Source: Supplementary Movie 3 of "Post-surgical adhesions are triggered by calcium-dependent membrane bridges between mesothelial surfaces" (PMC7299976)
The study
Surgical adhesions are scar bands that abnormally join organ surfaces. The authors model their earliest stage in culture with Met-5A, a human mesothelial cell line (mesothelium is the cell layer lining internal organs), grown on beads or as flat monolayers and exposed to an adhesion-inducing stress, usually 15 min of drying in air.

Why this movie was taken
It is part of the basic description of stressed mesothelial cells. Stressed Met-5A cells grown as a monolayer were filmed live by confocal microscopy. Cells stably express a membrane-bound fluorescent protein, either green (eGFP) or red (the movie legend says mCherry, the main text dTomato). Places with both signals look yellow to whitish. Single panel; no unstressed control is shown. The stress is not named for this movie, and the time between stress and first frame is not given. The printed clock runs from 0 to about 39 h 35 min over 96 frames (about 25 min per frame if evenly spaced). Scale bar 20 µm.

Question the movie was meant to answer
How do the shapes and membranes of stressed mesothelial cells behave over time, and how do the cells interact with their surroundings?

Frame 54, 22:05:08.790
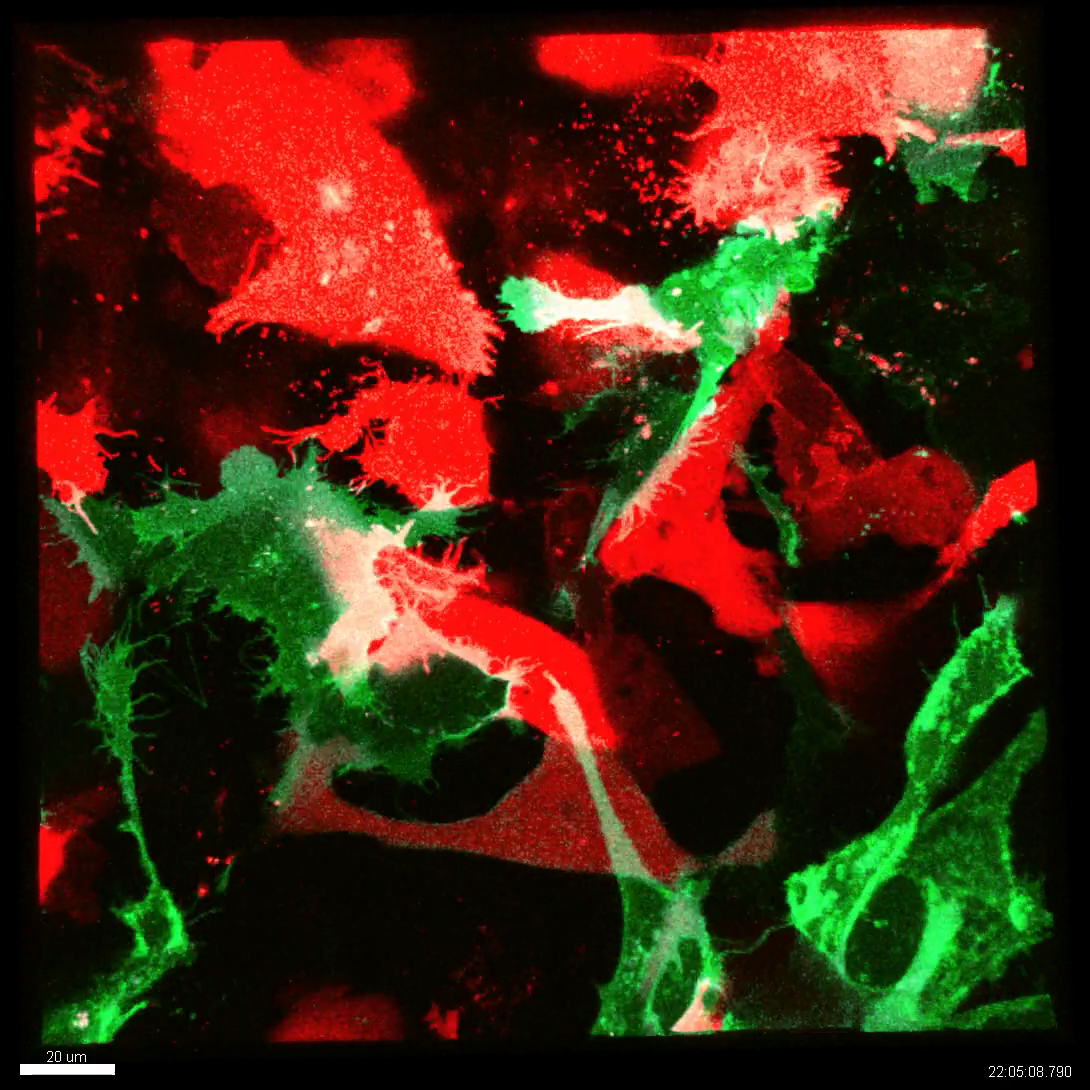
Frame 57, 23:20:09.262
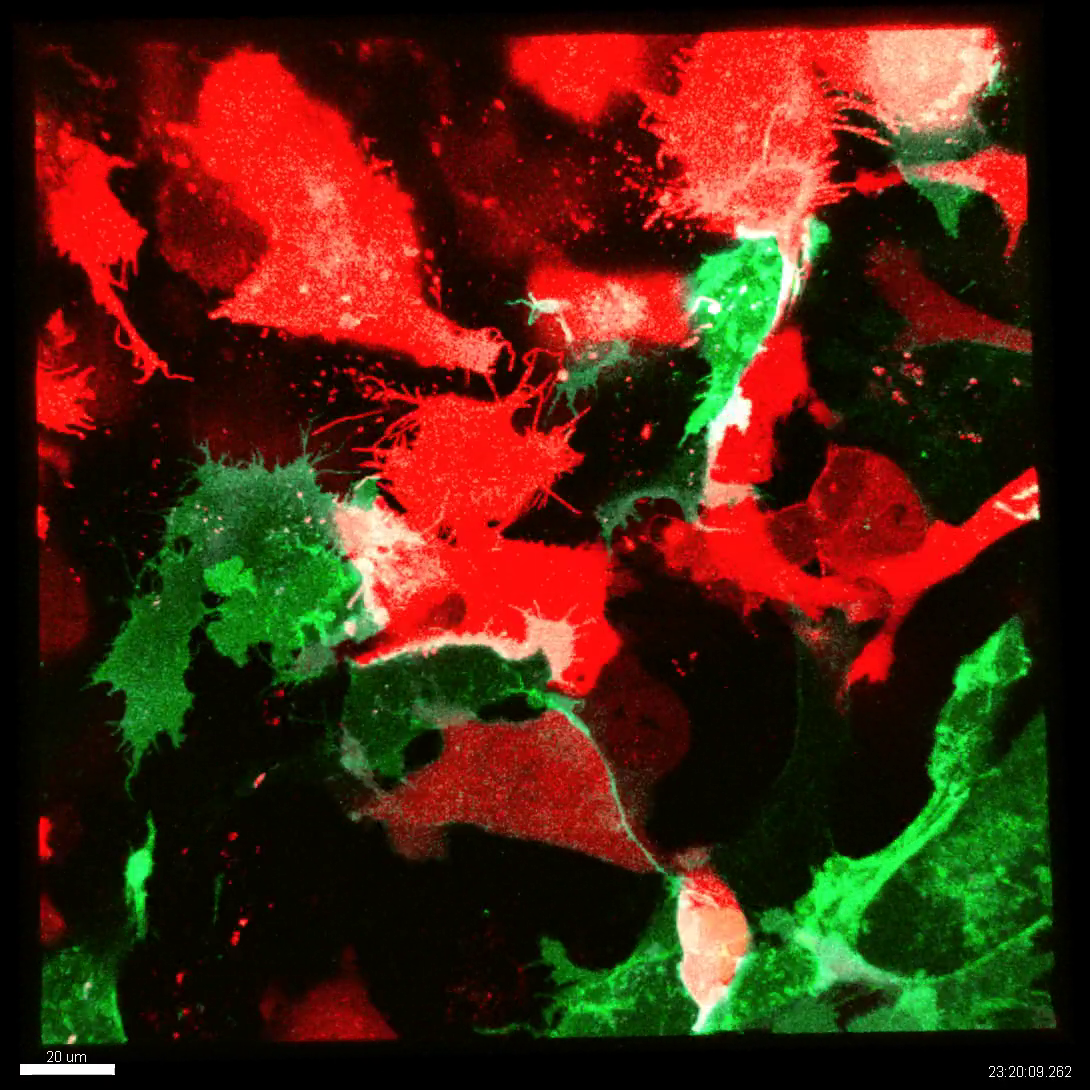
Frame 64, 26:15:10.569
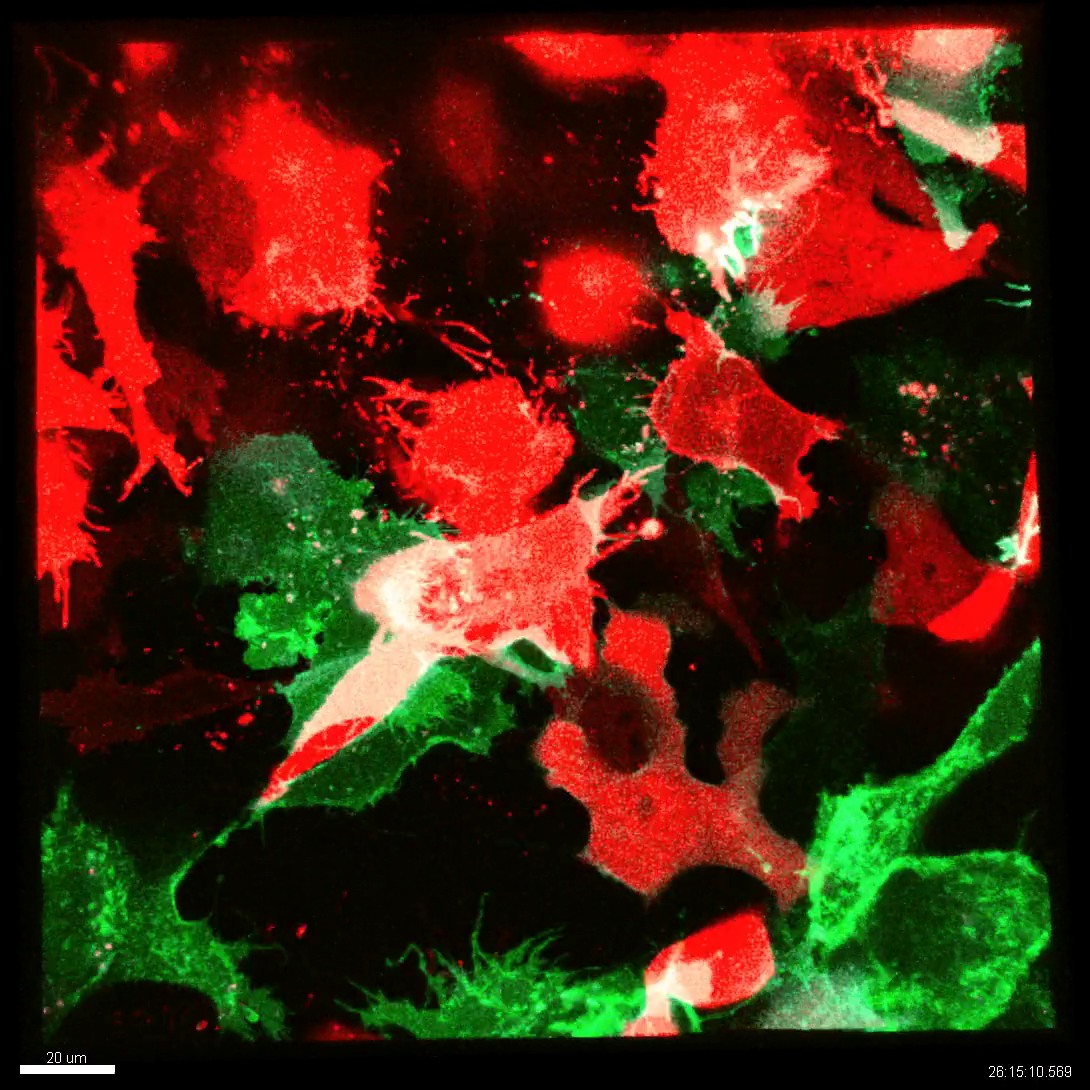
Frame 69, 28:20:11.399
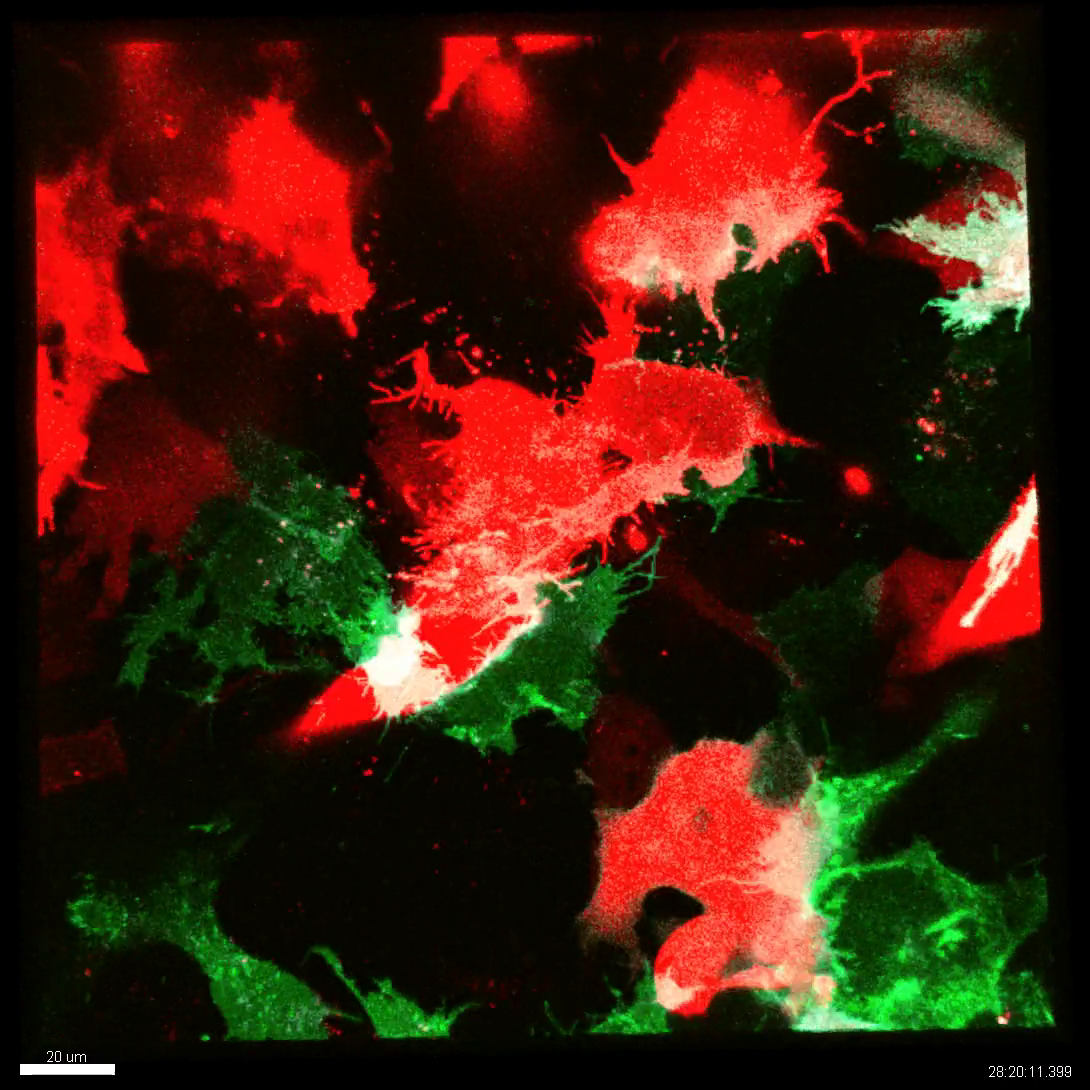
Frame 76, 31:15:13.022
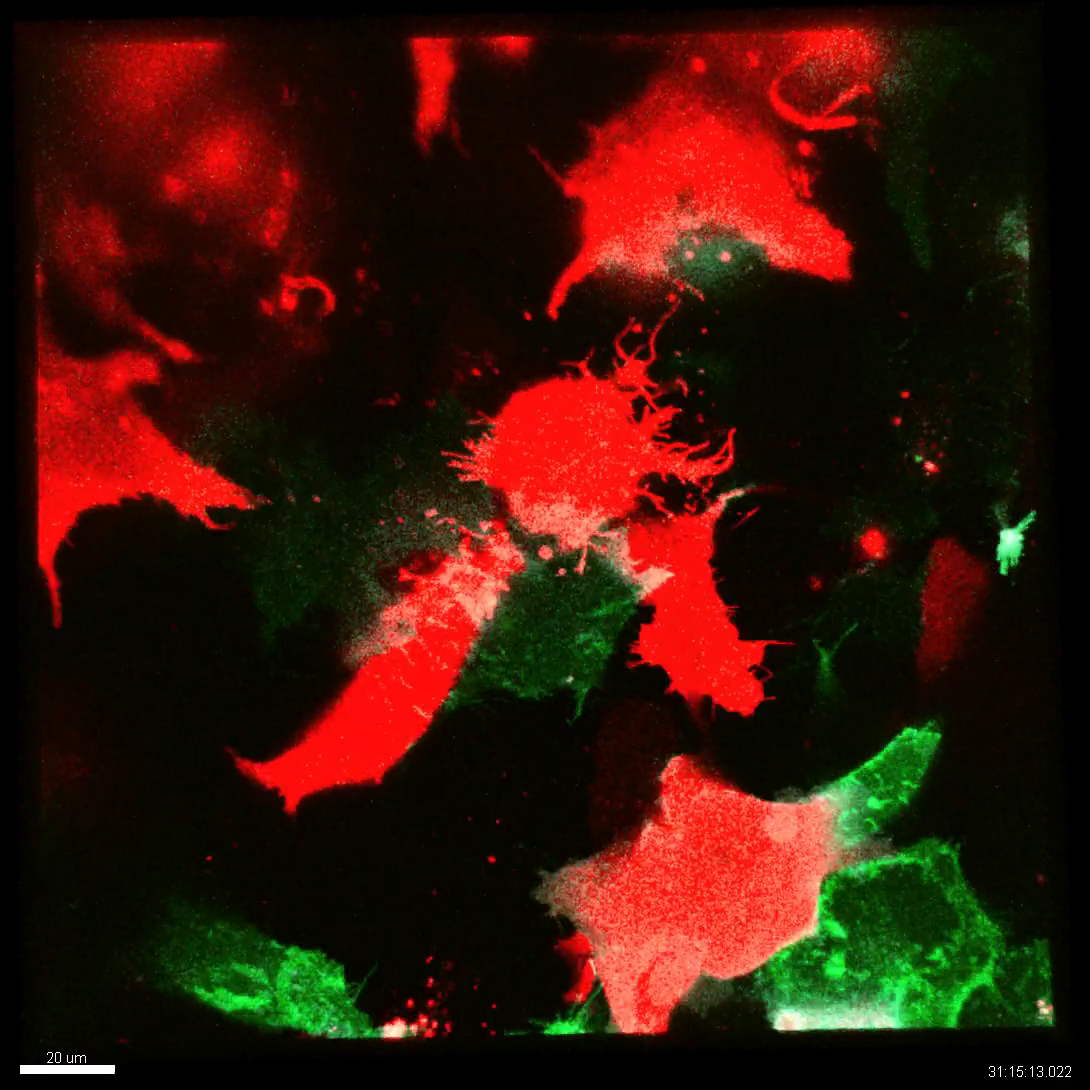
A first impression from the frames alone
One moving cell carries an mCherry/dTomato-filled body together with its own eGFP rim and eGFP-rich thin lamellae. Seen: eGFP speckle and an eGFP rim follow this cell through extension, rounding, sideways spreading and lobing for about 18 h, including while it is away from bright eGFP neighbours. At the end, scalloped margins with weak eGFP and almost no mCherry/dTomato lead its lobes. A saturated mCherry/dTomato-only patch at its base serves as an internal comparison and lacks the speckle, so simple bleed-through explains it poorly. Inference: one cell holds both labels. In a culture mixed from single-label lines, that would mean cell fusion, large-scale membrane transfer or accidental double labelling. Fusion of stressed mesothelial cells would be an unusual way to join surfaces.

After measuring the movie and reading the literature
Double-labelled cell is real; its origin is unseen
One crawling mesothelial cell really does carry both a red interior and a weaker green label that moves with it for at least 13 hours, but nothing in the film shows it being made by fusion, it may already have been double-labelled hours earlier, and the paper already says such cells are common.

A stressed mesothelial cell holding red and green labels matters because the authors propose that mesothelial surfaces join through fusing protrusions. One such cell was picked from the monolayer movie. The tests that would prove its nature (z-stack, single-label bleed-through control, starting-population check, nuclear label) cannot be run on this file. What can be tested says that the double signal is real in this one cell and that its origin is unknown.

The movie is not a plain two-colour overlay: blue is not fixed by red and green, so a white component is drawn where signals overlap. Most of the reported eGFP speckle is this white component; a weaker native green remains. Three tests were run over frames 64-96. At matched displayed red, the cell exceeds 149 of 154 other red segment-frames in green and white; 5 go the other way, all in frames 64-69. When the cell moves, ground it leaves loses green in 21 of 23 tests and ground it enters gains it in 23 of 26, so the green belongs to the moving body. At edges away from bright green cells, a green peak over both inside and outside appears in 21 of 33 frames, against 4 of 164 for other red segments. Thus the rim is intermittent, and my first, hand-picked profiles made it look steadier. Bleed-through is unlikely. Stacking of two cells that move together is unlikely but not excluded, since neighbours clearly overlap elsewhere. The leading lamella has little red rather than none, and the 'red-only' base patch is an overlapping brighter body with some speckle.

Fusion is not seen. In the frames viewed from 21 on, no two bodies merge. By eye, a red-centred, green-rimmed round cell at frames 36-37 is probably the same cell, before a green neighbour covers it at frames 43-54. One nucleolus-like spot argues weakly against recent whole-cell fusion. Double labelling from the start, transfer and earlier fusion all stay open; the passages read mention drug-selected lines and no colour sorting.

The paper already says stressed cells frequently express both labels, shows it in Fig. 3a and Movie 6, and reads it as protrusion fusion without multinucleated cells. Fig. 2 has no panel from this movie. A reviewer questioned the fusion reading. Nanotubes in Met5A, and GFP/RFP transfer in mesothelioma cells, were known. What remains is one well-supported example, followed by measurement for 13 hours, of a reported kind of cell.

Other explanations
Red bleed-through: for, G and W rise together over time and 5 of 154 other red segments match the cell; against, 149 of 154 do not at the same displayed red, and saturated red-only cells are near zero. Needs single-label controls, unavailable. About 5%.
Two stacked cells: for, neighbours do overlap (green lamella on the red cell, frame 47; yellowish overlap at 67-68), some mixed segments near green cells (bottom cell and central cluster) give the 4 edge peaks outside this cell, and there is no z-stack; against, the green ground moves with the red in 44 of 49 tests. About 10%.
Display effect: speckle is mostly a white component, possibly a software co-localisation channel (the paper used Imaris; not stated). Near 90% for the speckle texture, under 5% for the whole double signal, since native G also moves with the cell.
Origins. Double label from the start: lines were piggyBac-transfected and drug-selected; passages read mention no single-colour sorting, and how cells were mixed here is not described; about 45%. Transfer through protrusions: fits the paper's Cre assay, not witnessed; about 30%. Whole-cell fusion: no merge, one nucleolus-like spot, authors saw no multinucleated cells; about 15%.

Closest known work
Nearest: PMC7299976 (source; passages and Figs 2, 3, S4 opened): same cell line, double-positive cells reported and attributed to protrusion fusion. Left as new: only that one such cell, membrane-labelled in a flat layer, keeps both signals while moving for 13 h; its origin is not shown.
PMC3302868 (opened, passages): nanotubes in Met5A and LP9 cells; GFP/RFP transfer by time-lapse between mesothelioma cells; no stress.
PMC5795285 (opened, passages): eGFP stromal and mCherry breast cancer cells give double-fluorescent hybrids, backed by sorting, cloning and karyotype; other cells, stronger proof.
PMC11172233 (opened, passages): fusion reporters can give false signals, e.g. vesicle uptake.
PMC6781437 (abstract opening only): trogocytosis moves membrane patches between cultured cells.

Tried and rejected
Raw green as eGFP: rejected, it includes white. Bleed-through: disfavoured (149 of 154). A continuous rim: rejected, 21 of 33 frames only; my earlier hand-picked edge profiles, which showed it in most of eight frames, overstated it (frame 85 fails the fixed criterion). Base patch as clean control: weakened. Yellow versus white pixels as a stacking test: 1,708 px in frame 1 but 66 in frame 67, meaning of white unknown. Contours before frame 64 dropped. Search for a merge in frames 21-51: none seen. First script failed on an import.

